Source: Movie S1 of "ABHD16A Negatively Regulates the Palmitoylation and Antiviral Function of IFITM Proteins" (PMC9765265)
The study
IFITM proteins are small membrane proteins, induced by interferon, that help cells resist viruses. They carry a fatty acid (palmitoyl) group on cysteines. The authors ask whether ABHD16A, a member of the α/β-hydrolase domain family, binds IFITMs from human, pig and mouse, and whether it affects their palmitoylation, their place in the cell and their antiviral activity.

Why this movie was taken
It adds live imaging to the study's biochemistry and fixed-cell images. HEK293 cells were transiently transfected with human ABHD16A fused to GFP (green) and human IFITM1 fused to DsRed (red); pixels with both look yellow. There is one merged panel, a single confocal focal plane, at 37°C. No virus or drug is mentioned for this recording. Frames are 10 s apart; the printed clock runs from 0 to 450 s, although the caption says 360 s. Scale bar 10 µm. Solid and hollow arrows were added by the authors to mark positions of discrete signals.

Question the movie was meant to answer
Where are the ABHD16A and IFITM1 signals in a living cell, and how do they behave over several minutes?

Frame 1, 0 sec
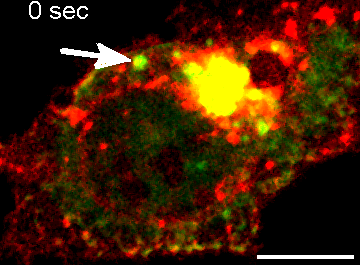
This HEK293 cell is making two introduced membrane proteins: ABHD16A-GFP, a lipid- and acyl-ester-cleaving hydrolase, and IFITM1-DsRed, an antiviral protein. From other work, palmitoyl groups on IFITM cysteines help hold the protein in the plasma membrane and endosomes, where it hinders virus fusion. ABHD16A is usually described as an ER-associated enzyme. If it removes palmitate from IFITM1, the two must meet on some membrane, and the movie asks where they coincide and whether those sites move.

At the start, both proteins are most concentrated in a compact body, roughly 5 µm across, beside the large, dim nucleus. This could be Golgi and recycling endosomes, lysosomes, or overexpressed protein that has clumped; its signal is saturated, so overlap inside it cannot be graded. IFITM1 alone dominates many scattered puncta, probably endosomes, and partly encircles a round, signal-poor compartment about 3–4 µm wide, perhaps a swollen vacuole. ABHD16A also spreads as a faint cytoplasmic haze, consistent with ER. The two proteins share stretches of the cell margin and a few discrete puncta, including the arrowed one near the edge, which is richer in ABHD16A. Sharing a spot at this resolution does not show binding, and one frame cannot reveal trafficking or depalmitoylation.

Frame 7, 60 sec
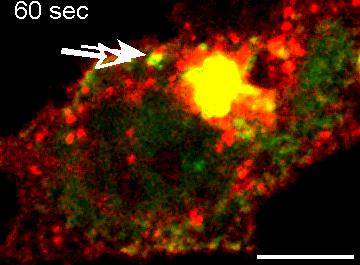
The cell is moving its IFITM1 compartments about while the central deposit stays in place. The arrowed ABHD16A-rich punctum lingers near the cell edge for about 30 s, then jumps about 1.4 µm inward, slips back and advances again, ending roughly 1.6 µm closer to that deposit. One IFITM1 punctum overlying the nuclear region appears to travel about 5 µm in 30 s, then turns partly back. Such stop-and-go, reversible movement suggests endosomes switching between microtubule motors, though 10 s sampling makes identities uncertain and no motor is labelled. The IFITM1 cluster at the margin also separates into distinct puncta.

By 60 s, IFITM1 signal has joined the arrowed punctum on one side, after IFITM1 spots lay close by. Contact, fusion or chance passage could explain this; it does not show binding or depalmitoylation. The round compartment's dark interior becomes smaller and its IFITM1 rim less continuous, either from reshaping or from leaving the focal plane.

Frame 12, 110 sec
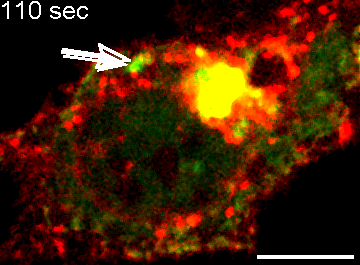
The cell now carries the arrowed ABHD16A-rich compartment back toward the periphery. It retreats about 2 µm from the central deposit in uneven steps, pausing between 90 and 100 s, which undoes the earlier inward shift. Such reversal fits an organelle switching between opposing motors or being pulled on an ER tubule, though neither is labelled. IFITM1 stays associated but its arrangement changes: the site is compact and rounded at 90–100 s, then elongates by 110 s into an ABHD16A-rich leading part, with a compact IFITM1 punctum touching its tip, and a faintly mixed trailing part. This could be a stretching compartment or several touching vesicles, so stable fusion or binding remains unproven.

The central deposit loses about a fifth of its saturated core, mostly on its peripheral side, by compaction or a slow focal shift. IFITM1 puncta between the nucleus and the nearby margin gather into a larger cluster by 80 s and spread into a row by 110 s, consistent with transient endosome contacts. The nuclear-region punctum now only jitters. The round compartment's dark interior and IFITM1 rim are clear again, so its earlier shrinkage was reversible reshaping or a focal shift, not loss.

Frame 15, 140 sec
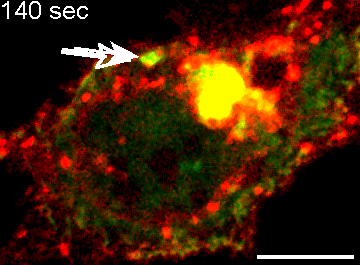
The cell reverses the arrowed compartment again, drawing it about 1.4 µm back toward the central deposit in steps that shorten from 110 to 140 s. This second inward run strengthens the picture of bidirectional movement near the periphery, probably by alternating motors or tethering to a moving ER tubule. The elongated site seen at 110 s becomes compact by 120 s and a mixed oval by 140 s. The two signals neither separate nor fully blend: a compact IFITM1 punctum keeps its place on the side facing the nucleus, against ABHD16A-rich membrane. Their shared travel favours one compartment or attached vesicles over chance passage, but does not demonstrate binding or depalmitoylation.

IFITM1 compartments elsewhere follow independent paths. The row between the nucleus and the nearby margin disperses, supporting transient contacts there, and the large IFITM1 spot at the far margin breaks into smaller puncta. The nuclear-region punctum apparently resumes travel, moving about 2 µm by 130 s, then pauses. Meanwhile, the ABHD16A patch over the nucleus and the central deposit hold position, so whole-cell drift cannot explain these movements.

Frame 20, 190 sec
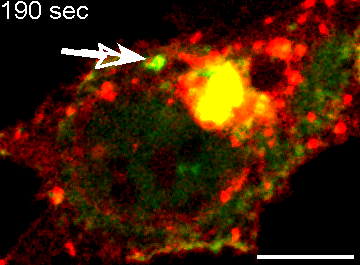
The ABHD16A-rich compartment largely loses its visible IFITM1 partner while still shuttling near the cell edge. It creeps about 0.8 µm inward by 160 s, jumps back roughly 1.2 µm by 170 s, pauses, then runs inward again by 190 s. At 150–160 s IFITM1 is still mixed into it and extends from the side facing the central deposit. By 170 s a faint mixed piece sits apart, and by 180 s the main body is almost purely ABHD16A, regaining only a little IFITM1 at 190 s. This weakens the reading of one stable shared compartment and favours touching vesicles or a pinching subdomain, though either could have left the focal plane. Depalmitoylation cannot be inferred from this loss.

The cell also draws in its IFITM1-bearing margin on the side of the nucleus away from the deposit. The edge retracts about 1 µm as a concave arc between two extensions, probably by losing adhesion under cortical tension. The IFITM1 punctum over the nucleus reaches a second spot near the nuclear border by 160 s; two spots reappear at 170 s and fade by 180 s, probably leaving the focal plane. The central deposit keeps its place and size.

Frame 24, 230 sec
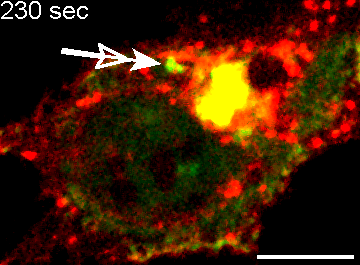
The cell keeps moving the ABHD16A-rich compartment toward the central deposit, continuing the inward run that began by 190 s. It first slips about 0.8 µm toward the nucleus, then advances nearly 2 µm in shortening steps. The deposit shifts far less, so drift cannot explain most of this. The sideways start and slowing fit motor transport through crowded membranes or pulling by an attached ER tubule.

The compartment deforms along the way: patchy at 200 s, hooked at 210 s and two-lobed by 230 s. IFITM1 contacts change too, with a mixed area on its nuclear-facing side at 210 s and another toward an IFITM1-rich strand at 220 s. By 230 s that strand arches past it and IFITM1 overlaps roughly half of the body, while ABHD16A still dominates the rest. This supports repeated partial contacts over full fusion, without showing binding or depalmitoylation.

Elsewhere, a rounded IFITM1 cluster stretches along the nuclear border, while the row on the opposite side compacts, probably as endosomes regroup. The IFITM1-bearing margin on the side away from the deposit retracts a further half micrometre or so.

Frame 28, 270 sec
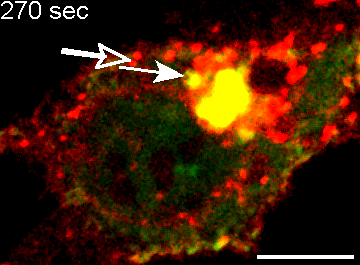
The cell delivers the ABHD16A-rich compartment to the IFITM1-rich membranes around the central deposit. It covers about 1.5 µm by 240 s, then creeps roughly another 1.2 µm by 270 s, while the deposit barely moves. A fast run ending in slow steps fits motor-driven transport into a crowded or tethering perinuclear region, though motors and tethers remain unseen.

On arrival, its membranes appear to reorganise. A patchy, hooked ABHD16A body at 240–250 s becomes diffuse and mixed by 260 s, then a compact, round spot with strong signal from both proteins at 270 s. IFITM1 rises more in the spot than around it, so membranes may have docked or fused there, although overlap within the optical section is likely in such an IFITM1-rich region. A second ABHD16A-rich patch, on the deposit's nuclear side, also gains IFITM1 signal without travelling far, so mixing may be favoured around this hub. Neither site demonstrates binding or depalmitoylation.

The IFITM1 cluster beside the nucleus stretches, then splits into separate puncta, again consistent with transient endosome contacts. The margin away from the deposit continues to retract, by about 0.6 µm.

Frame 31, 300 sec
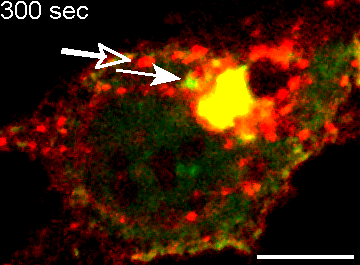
The ABHD16A-rich compartment stays parked beside the central deposit, moving back by only 0.3–0.4 µm, so its inward run has ended in apparent tethering or confinement. Its close mixing with IFITM1 loosens gradually. At 280–290 s both signals still overlap across about half the body, with ABHD16A clearest on the side away from the deposit at 280 s, and by 300 s ABHD16A dominates more of it, with IFITM1 membranes alongside. This partial re-separation weakens the idea that arrival led to complete fusion and favours changeable docking or overlap in depth. The second patch, on the deposit's nuclear side, instead stays mixed throughout, so contacts around this hub differ in persistence. Neither behaviour reports palmitoylation.

IFITM1 membranes around the round compartment reorganise while its dark interior persists. A lobed mass on the side away from the deposit elongates by 280–290 s and resolves into separate puncta by 300 s, while a neighbouring mass spreads along the rim. This suggests that the rim is at least partly mobile endosomes gathered against a vacuole, rather than one continuous IFITM1-coated membrane.

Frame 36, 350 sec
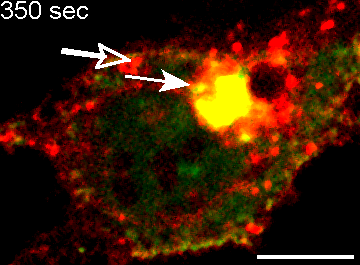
The ABHD16A-rich compartment resumes its inward creep, covering about 1.2 µm and nestling into the IFITM1-rich membranes on the flank of the central deposit. The deposit itself shifts much less. IFITM1 mixing now increases gradually: the body is patchy at 310–320 s, has a mixed centre and ABHD16A-rich edges at 330 s, and is a small, mostly mixed spot by 350 s, with ABHD16A signal somewhat weaker than at 310 s. Slow fusion or tightening apposition could produce this, as could partial departure from the focal plane, and none of these shows binding or depalmitoylation. The mixed patch on the deposit's nuclear side persists.

IFITM1 membranes on the outer side of the round compartment bunch together from 330 s, then extend toward the cell margin by 350 s, thinning part of the rim. This supports mobile endosomes gathered against a vacuole.

The cell also pulls in the margin on the side away from the deposit by about another micrometre, deepening the concave arc between its two extensions. This fits continued loss of adhesion or contraction there, although a thin edge rising out of focus would look similar.

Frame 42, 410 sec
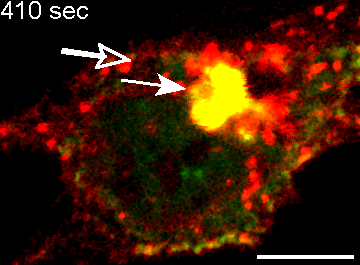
The cell now keeps the ABHD16A-rich compartment docked against the central deposit, where it moves little relative to that hub. ABHD16A regains prominence in part of it at 370 s, then bright mixed spots occupy the site from 380 to 400 s; by 410 s it is patchy and more IFITM1-weighted. Contact is therefore long-lasting but still changing, which fits tethered or partly fused membranes, though overlap in depth remains possible. The deposit also remodels: mixed material appears at its peripheral shoulder around 380–390 s and seems continuous with a taller core by 400–410 s. Saturation prevents telling membrane delivery from reshaping, and neither reports binding or depalmitoylation.

IFITM1 puncta along the nuclear border enlarge into a cluster by 380 s, stretch at 390 s and form a row about 5 µm long by 410 s, probably endosomes aligning along a shared track. The round compartment's outline flattens and its outer IFITM1 rim opens, reinforcing the view that separate, mobile membranes form that rim, although a focal shift could contribute.

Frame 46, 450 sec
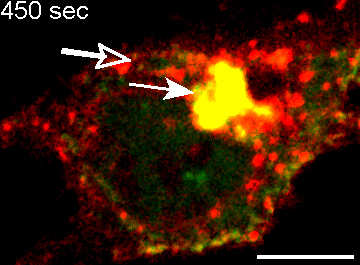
The cell ends the recording with the ABHD16A-rich compartment embedded in the central deposit's flank. It appears as a mixed hook at 420 s and blends into the deposit at 430-440 s, but by 450 s a patchy edge with ABHD16A-rich specks reappears. Complete fusion is therefore not established; tethered membranes moving through the focal plane would look similar.

The hub also exchanges or reshapes membrane at its borders. A mixed spot beside the round compartment brightens and lengthens into an arm about 2.5 µm long, perhaps a tubule or vesicles lining up. On the opposite side, an IFITM1 lobe stretches outward from 430 s and leaves a separate punctum by 450 s, suggesting detachment. The IFITM1 row along the nucleus breaks up, so any shared track held it only briefly.

Overall, the two proteins share a stable hub and changing peripheral contacts, but this recording cannot show binding or depalmitoylation.

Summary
This HEK293 cell carries ABHD16A, a hydrolase, and IFITM1, a membrane protein, on partly separate, moving membranes that share a stable perinuclear hub. The hub, possibly Golgi, endosomes, lysosomes or overexpression aggregate, stays beside the nucleus from 0 to 450 s; its saturated core shrinks by about a fifth by 140 s and partly regrows after 370 s. An ABHD16A-rich compartment starts near the cell edge, gains IFITM1 by 60 s and shuttles back and forth until about 170–180 s, when it loses most visible IFITM1. It then runs inward, reaches the hub's surrounding membranes by 270 s, pauses, and is embedded in the hub's flank from about 350 s, roughly 7 µm from its start. Alternating motors or ER tethers could explain these reversals. Its IFITM1 content fluctuates throughout, favouring changing contacts over one complete fusion, although focal shifts could contribute. Most other IFITM1 puncta, probably endosomes, cluster and disperse without strong ABHD16A signal. Meanwhile, the IFITM1-bearing margin on the side away from the hub retracts 6–7 µm into a concave arc, with clear phases at 140–190 and 300–350 s.

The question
The movie answers this partly. ABHD16A lies in faint, ER-like haze, a few puncta and the hub; IFITM1 lies in many puncta, around the vacuole-like compartment, at the margin and in the hub. Both share the hub and one marginal stripe throughout. Away from the hub, the two signals match only weakly, but more than chance, and this hardly changes (correlation about 0.3, against near zero when one image is displaced). The tracked compartment is ABHD16A-rich at 0 s, mixed at 140 s, largely ABHD16A at 180–200 s, strongly mixed on arrival at 270 s, and mixed in the hub's flank at 350 s. Thus overlap is persistent at some sites and transient at others. From other work, IFITM1 is usually found mostly at the plasma membrane, and ABHD16A is reported to reduce it there (PMC12210952), yet endogenous IFITM1 can also reside in endolysosomes (PMC13386968). The many puncta here therefore cannot be credited to ABHD16A without a cell lacking it. One cell, one focal plane, overexpression, saturation and no organelle markers limit identification. Binding, depalmitoylation and antiviral function are not tested.

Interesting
1. ABHD16A keeps a small patch over the nucleus, with little IFITM1, from 0 to 450 s. It could be ER in a nuclear-envelope fold, or membrane above or below the nucleus. Its persistence is clear, its identity uncertain. Z-stacks with lamin and ER markers would test this.

2. Both proteins line one stretch of the cell margin throughout, although ABHD16A is mainly an ER protein at low expression (PMC9725753). A second ABHD16A-lined stretch, near where the tracked compartment starts, fades after about 150 s. The lines could be ER–plasma membrane contact, or overexpressed enzyme reaching the surface; the fading could be a focal shift. I am fairly sure of the overlap, not its cause. TIRF with plasma-membrane and contact-site markers, plus tagging of the endogenous proteins, would test it.

3. IFITM1 membranes regroup around a round, dark compartment, which looks slightly flattened after about 370 s. It could be a swollen endosome or macropinosome to which smaller endosomes dock. I am moderately sure the rim is separate mobile membranes; the flattening could be focal shift. Dextran uptake, Rab5/Rab7/LAMP1 markers, fast volumetric imaging and untransfected controls would test this.

